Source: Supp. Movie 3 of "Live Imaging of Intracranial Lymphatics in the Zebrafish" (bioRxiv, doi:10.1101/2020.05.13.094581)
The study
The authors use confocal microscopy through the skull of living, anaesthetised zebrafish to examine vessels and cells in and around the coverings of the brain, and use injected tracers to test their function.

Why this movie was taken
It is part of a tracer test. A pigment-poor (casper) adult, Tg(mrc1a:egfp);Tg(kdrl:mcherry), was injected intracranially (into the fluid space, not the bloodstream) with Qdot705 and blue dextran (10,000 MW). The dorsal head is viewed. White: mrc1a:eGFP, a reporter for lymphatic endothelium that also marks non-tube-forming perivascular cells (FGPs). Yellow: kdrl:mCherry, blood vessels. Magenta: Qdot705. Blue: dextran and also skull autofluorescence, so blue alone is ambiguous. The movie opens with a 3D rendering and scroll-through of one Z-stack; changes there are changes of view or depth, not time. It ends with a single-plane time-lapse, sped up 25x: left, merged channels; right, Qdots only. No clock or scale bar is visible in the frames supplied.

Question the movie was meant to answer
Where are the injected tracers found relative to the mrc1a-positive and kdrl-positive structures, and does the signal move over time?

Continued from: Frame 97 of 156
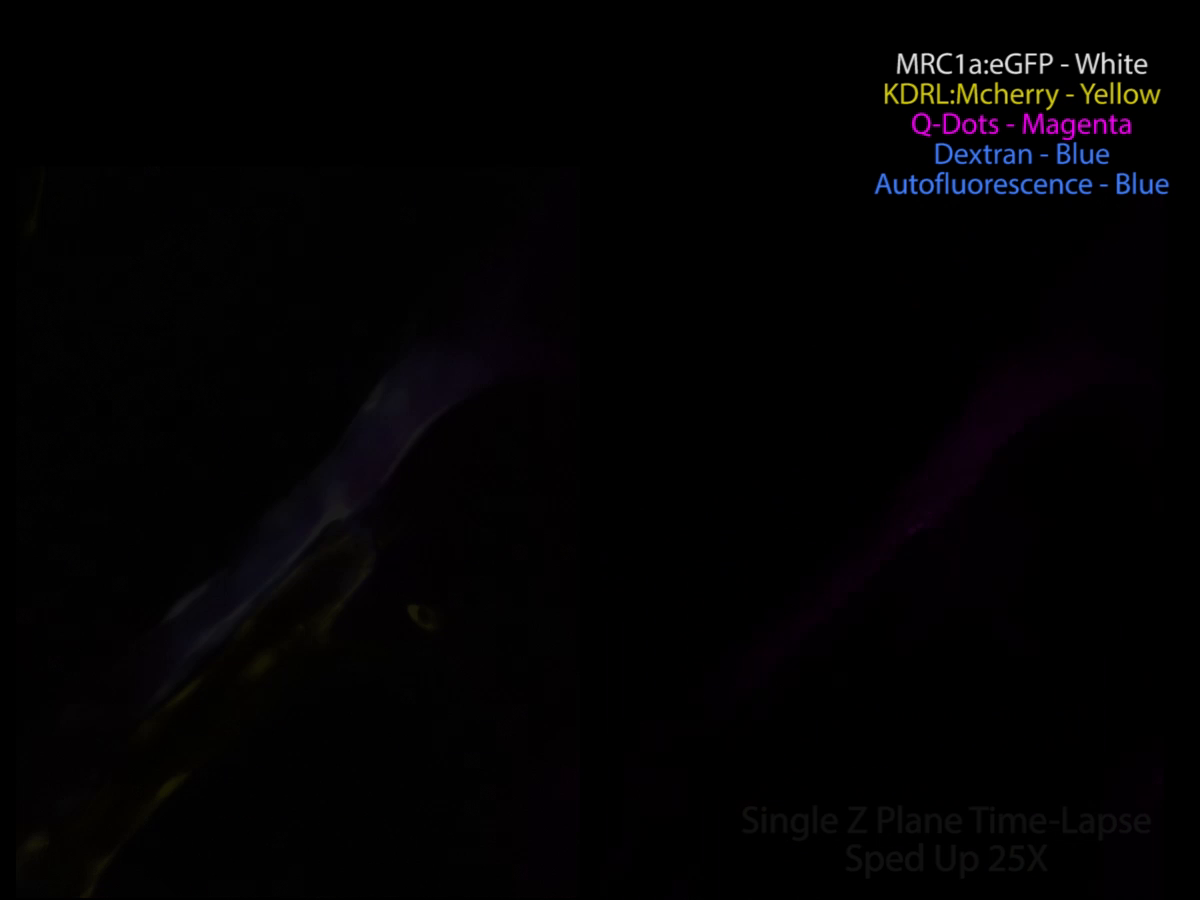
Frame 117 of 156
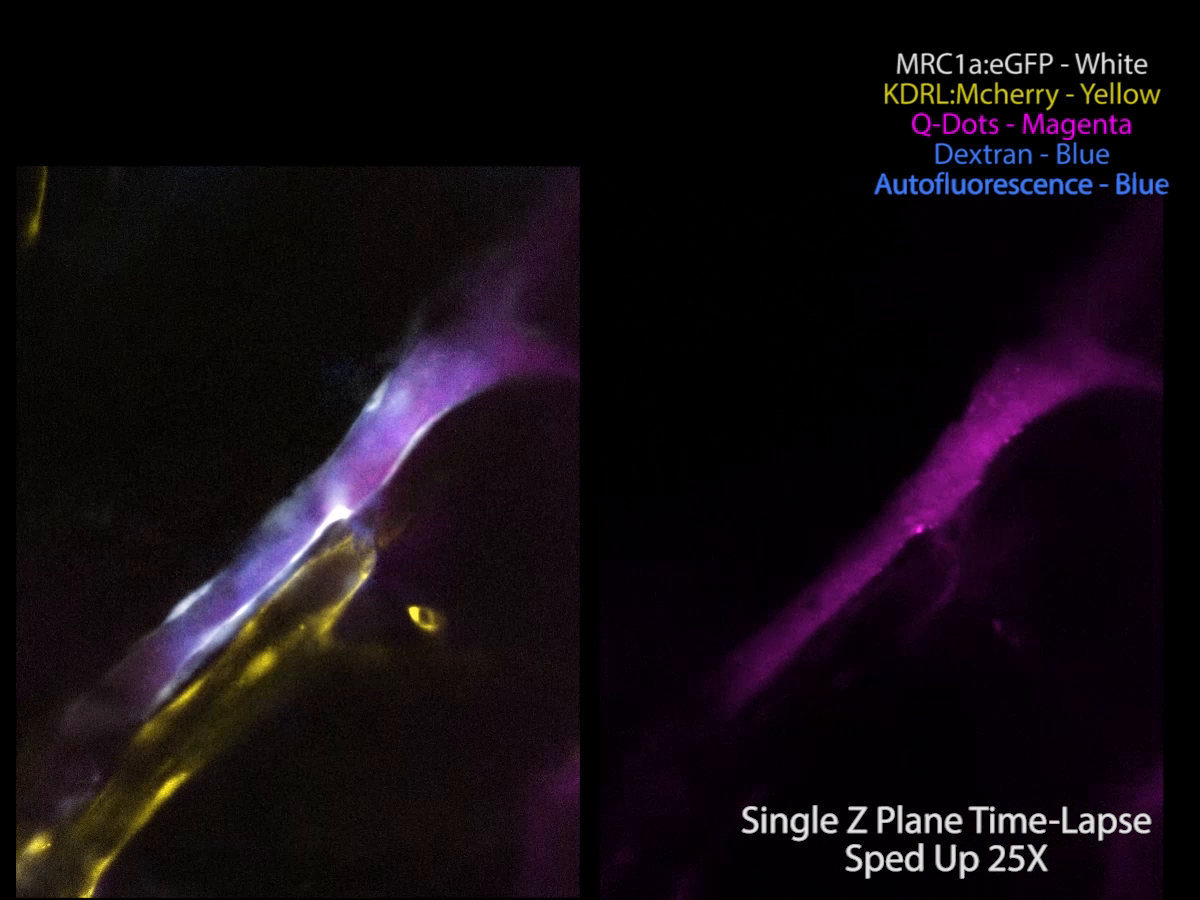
The mrc1a-positive lymphatic holds both its shape and its tracer, while small bright Qdot specks move inside it. Its walls and the neighbouring kdrl-positive trunk stay in place. Specks in the far, wide part appear and are lost within a few frames, and one in the narrow stretch can probably be followed over four frames, moving away from the inward fold. Suspended clumps carried in the fluid would explain this, but one short run does not establish the direction of flow.

A rounded dark fleck in the narrow stretch, about half as wide as the lumen, behaves differently: it keeps one place throughout. It is dark in both the Qdot and blue signals, so something there excludes both tracers, perhaps a cell lodged against the wall or an endothelial bulge. It is not a cell drifting with the fluid.

A bright Qdot cluster stays at the mrc1a fold where the column narrows, and a row of small puncta stays along the wall beyond it, probably tracer caught on or taken up by the endothelium. At full brightness the column is grainy rather than smooth, as I described it earlier. Blue signal confined by the same walls makes luminal dextran likely.

A thin Qdot line curves around the blood vessel's end, probably perivascular tracer, while its lumen remains largely free of Qdots. At the far end, Qdots extend beyond clear mrc1a borders, so enclosure there is unproven.

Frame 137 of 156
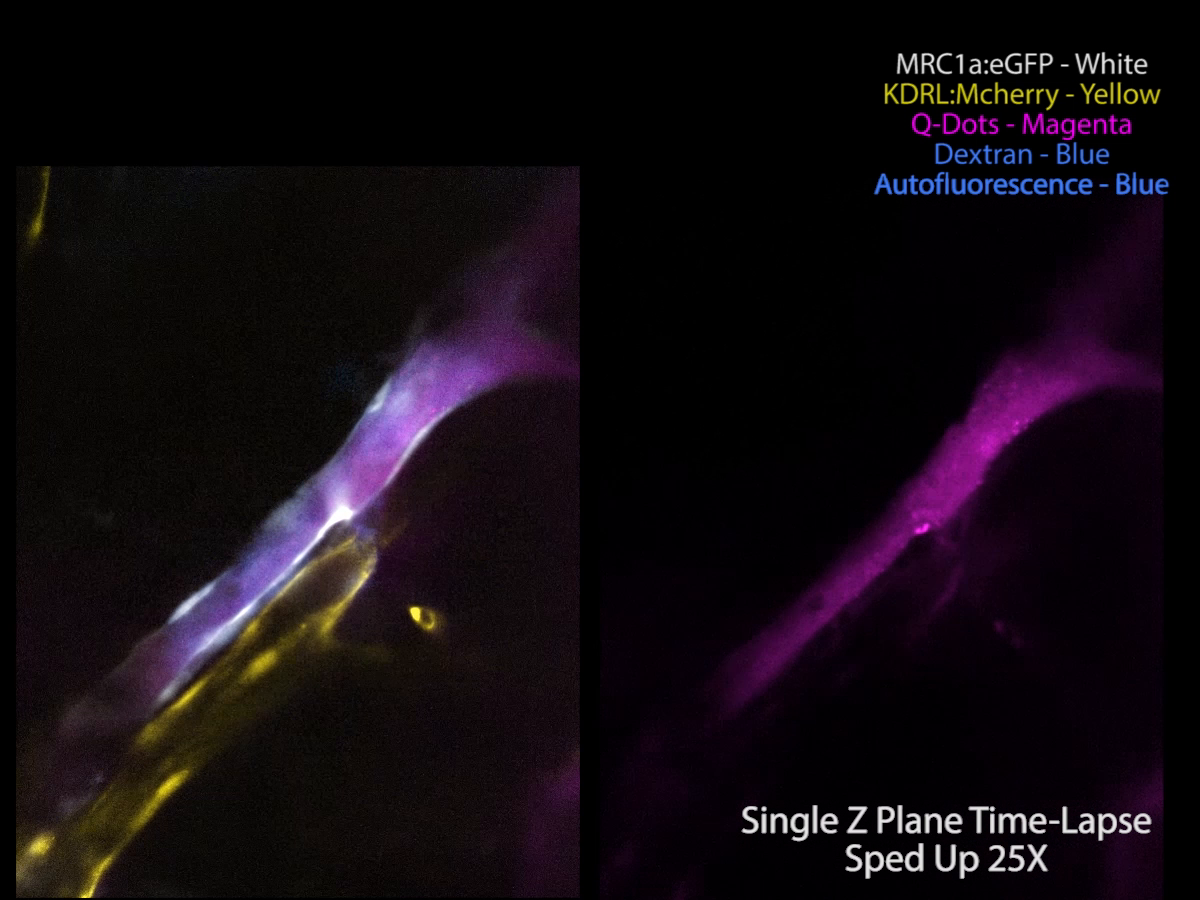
The lymphatic keeps its Qdot load and its width while Qdot specks travel inside it, so its contents move. One speck can be followed inward from the far end toward the wide part over about seven frames, covering roughly one vessel width. Later, a pair of specks close to the wall of the wide part shifts a little the other way. Opposite runs so close together fit clumps wandering in nearly still or sloshing fluid better than a steady stream, although uniformly labelled fluid could still flow unseen between them.

The dark fleck in the narrow stretch has not moved with the specks, which supports something fixed to or part of the wall rather than a cell carried along. No filling front passes. The column brightens only slightly along its whole length, which could be slow accumulation or a change in Qdot emission.

The Qdot cluster at the endothelial fold becomes clearly larger about a third of the way through this interval and stays so, as expected if more tracer is caught or taken up there, though a small shift in depth could also reveal more of it. The curved Qdot line around the blood vessel's end is unchanged. The kdrl-positive lumen still gains no obvious Qdots, and blue signal stays in the lymphatic, supporting retention of both tracers there.

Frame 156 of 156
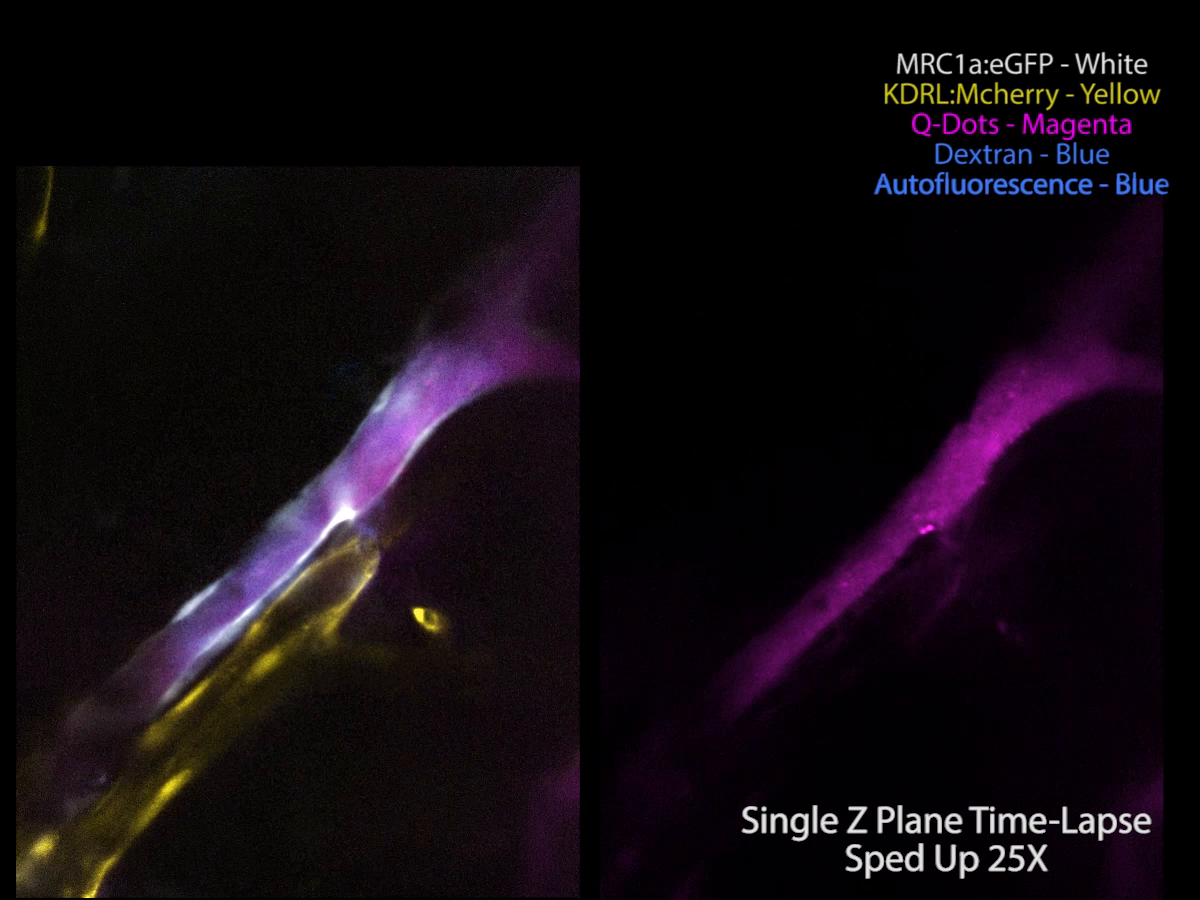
The lymphatic still holds its tracer as the movie ends, and the specks inside it show that its contents move without a lasting direction. A very bright speck in the wide part can be followed over four successive frames, shifting toward the far end by about a third of the vessel's width. A second follows nearby, and near the end another moves mainly across the lumen. Over the whole time-lapse, such steps along the vessel cancel out, so the clumps wander or slosh. No steady flow is shown, although flow of uniformly labelled fluid would escape notice.

The dark fleck in the narrow stretch is still at the same place at the last frame. A cell arrested in the lumen or an inward bulge of endothelium is therefore more likely than cells drifting past.

The Qdot cluster at the endothelial fold keeps its enlarged size, so its earlier growth was not a flicker, and trapping or uptake there remains likely. Qdots along the column are about a tenth brighter than early in the time-lapse, while the blue and mrc1a signals have dimmed; slow accumulation or brightening of the Qdots themselves could do this. The kdrl-positive lumen still shows no obvious Qdots.

Overall, Qdots, and probably dextran, placed in the fluid space occupy a mrc1a-positive tube rather than the adjacent blood vessel, as expected of lymphatic drainage. How they entered was not seen.

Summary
In the adult zebrafish head, blood vessels and mrc1a-positive lymphatics run side by side as separate compartments. Lymphatics are expected to collect fluid and particles, and tracer injected into the fluid space tests this. Frames 1–96 explore one fixed volume, so their changes are viewpoint or depth, not time. An autofluorescent layer, probably skull, separates an outer set of blood vessels and mrc1a-positive strands from a deeper set (frames 14, 49). A granular Qdot deposit lies in that layer, and cleft-like pools lie deeper, outside vessels (frames 1–80). The outer strands, including one with a dark slit (frame 72), held little or no tracer. Deeper sections showed Qdots within a broad mrc1a-positive tube beside a kdrl-positive trunk with a dark lumen (frames 86–92).

In the single-plane time-lapse (frames 97–156, no clock), endothelial borders enclosed a continuous Qdot column with matching blue signal, probably dextran. The walls and column width held steady, without an advancing front or emptying; Qdots brightened by about a tenth or less. Bright specks moved over short runs in different directions. One dark fleck, which excluded both tracers, stayed in place, and a Qdot cluster at a wall fold enlarged and persisted.

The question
Partly. The location is clear for Qdots: they fill the interior of one mrc1a-positive tube (frames 86–92 and 97–156), while the adjacent kdrl-positive lumen shows no obvious Qdots. In other work, such intracranial lymphatics line the inner skull and can drain substances from the brain [PMC8067019]. Tracer also lies outside vessels (frames 1–80), and many mrc1a-positive strands are not visibly loaded. Dextran in the tube is likely, because blue signal follows its interior and is missing at the same dark fleck as the Qdots, but autofluorescence is not excluded. The signal does move locally: specks can be followed for several frames (123–129 inward from the far end, 142–145 back toward it) while the walls stay put. Their steps along the vessel cancel out, so no net transport is shown; flow of evenly labelled fluid would be invisible. The entry route is not shown. No clear uptake by FGPs was seen.

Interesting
1. A bright Qdot cluster sits where the endothelium folds inward and the column narrows, enlarges around frames 123–126 and stays larger, and small puncta line the wall beyond it (frames 102–156). This could be tracer caught at a valve-like fold or taken up by the endothelium, as related brain lymphatic endothelial cells do by endocytosis [PMC5457137]; a small depth shift could contribute to the enlargement. Moderate confidence in the persistence, low in the cause. Test with high-resolution Z-stacks, endosome markers, and valve markers such as Prox1 or Foxc2.

2. One rounded dark fleck, about half the lumen wide, stays fixed in the narrow stretch while specks move elsewhere (frames 102–156). It is dark for both tracers, so it may be an arrested immune cell or an endothelial bulge. High confidence that it is stationary, low in its identity. Test with leukocyte reporter fish (mpeg1, lyz, lck) and a nuclear endothelial label.

3. Loading follows depth: the tube beneath the autofluorescent layer fills, while mrc1a-positive strands outside it stay nearly empty (frames 52, 72). The simplest guess is that bone separates superficial lymphatics from the injected fluid. It is not the whole story, since a slim deep strand in Qdot-rich tissue also stays unfilled (frame 46). Moderate confidence in the pattern, low in its cause. Test by imaging tracer with a bone label such as sp7, varying injection site and waiting time, and injecting tracer directly into one lymphatic to map connections.

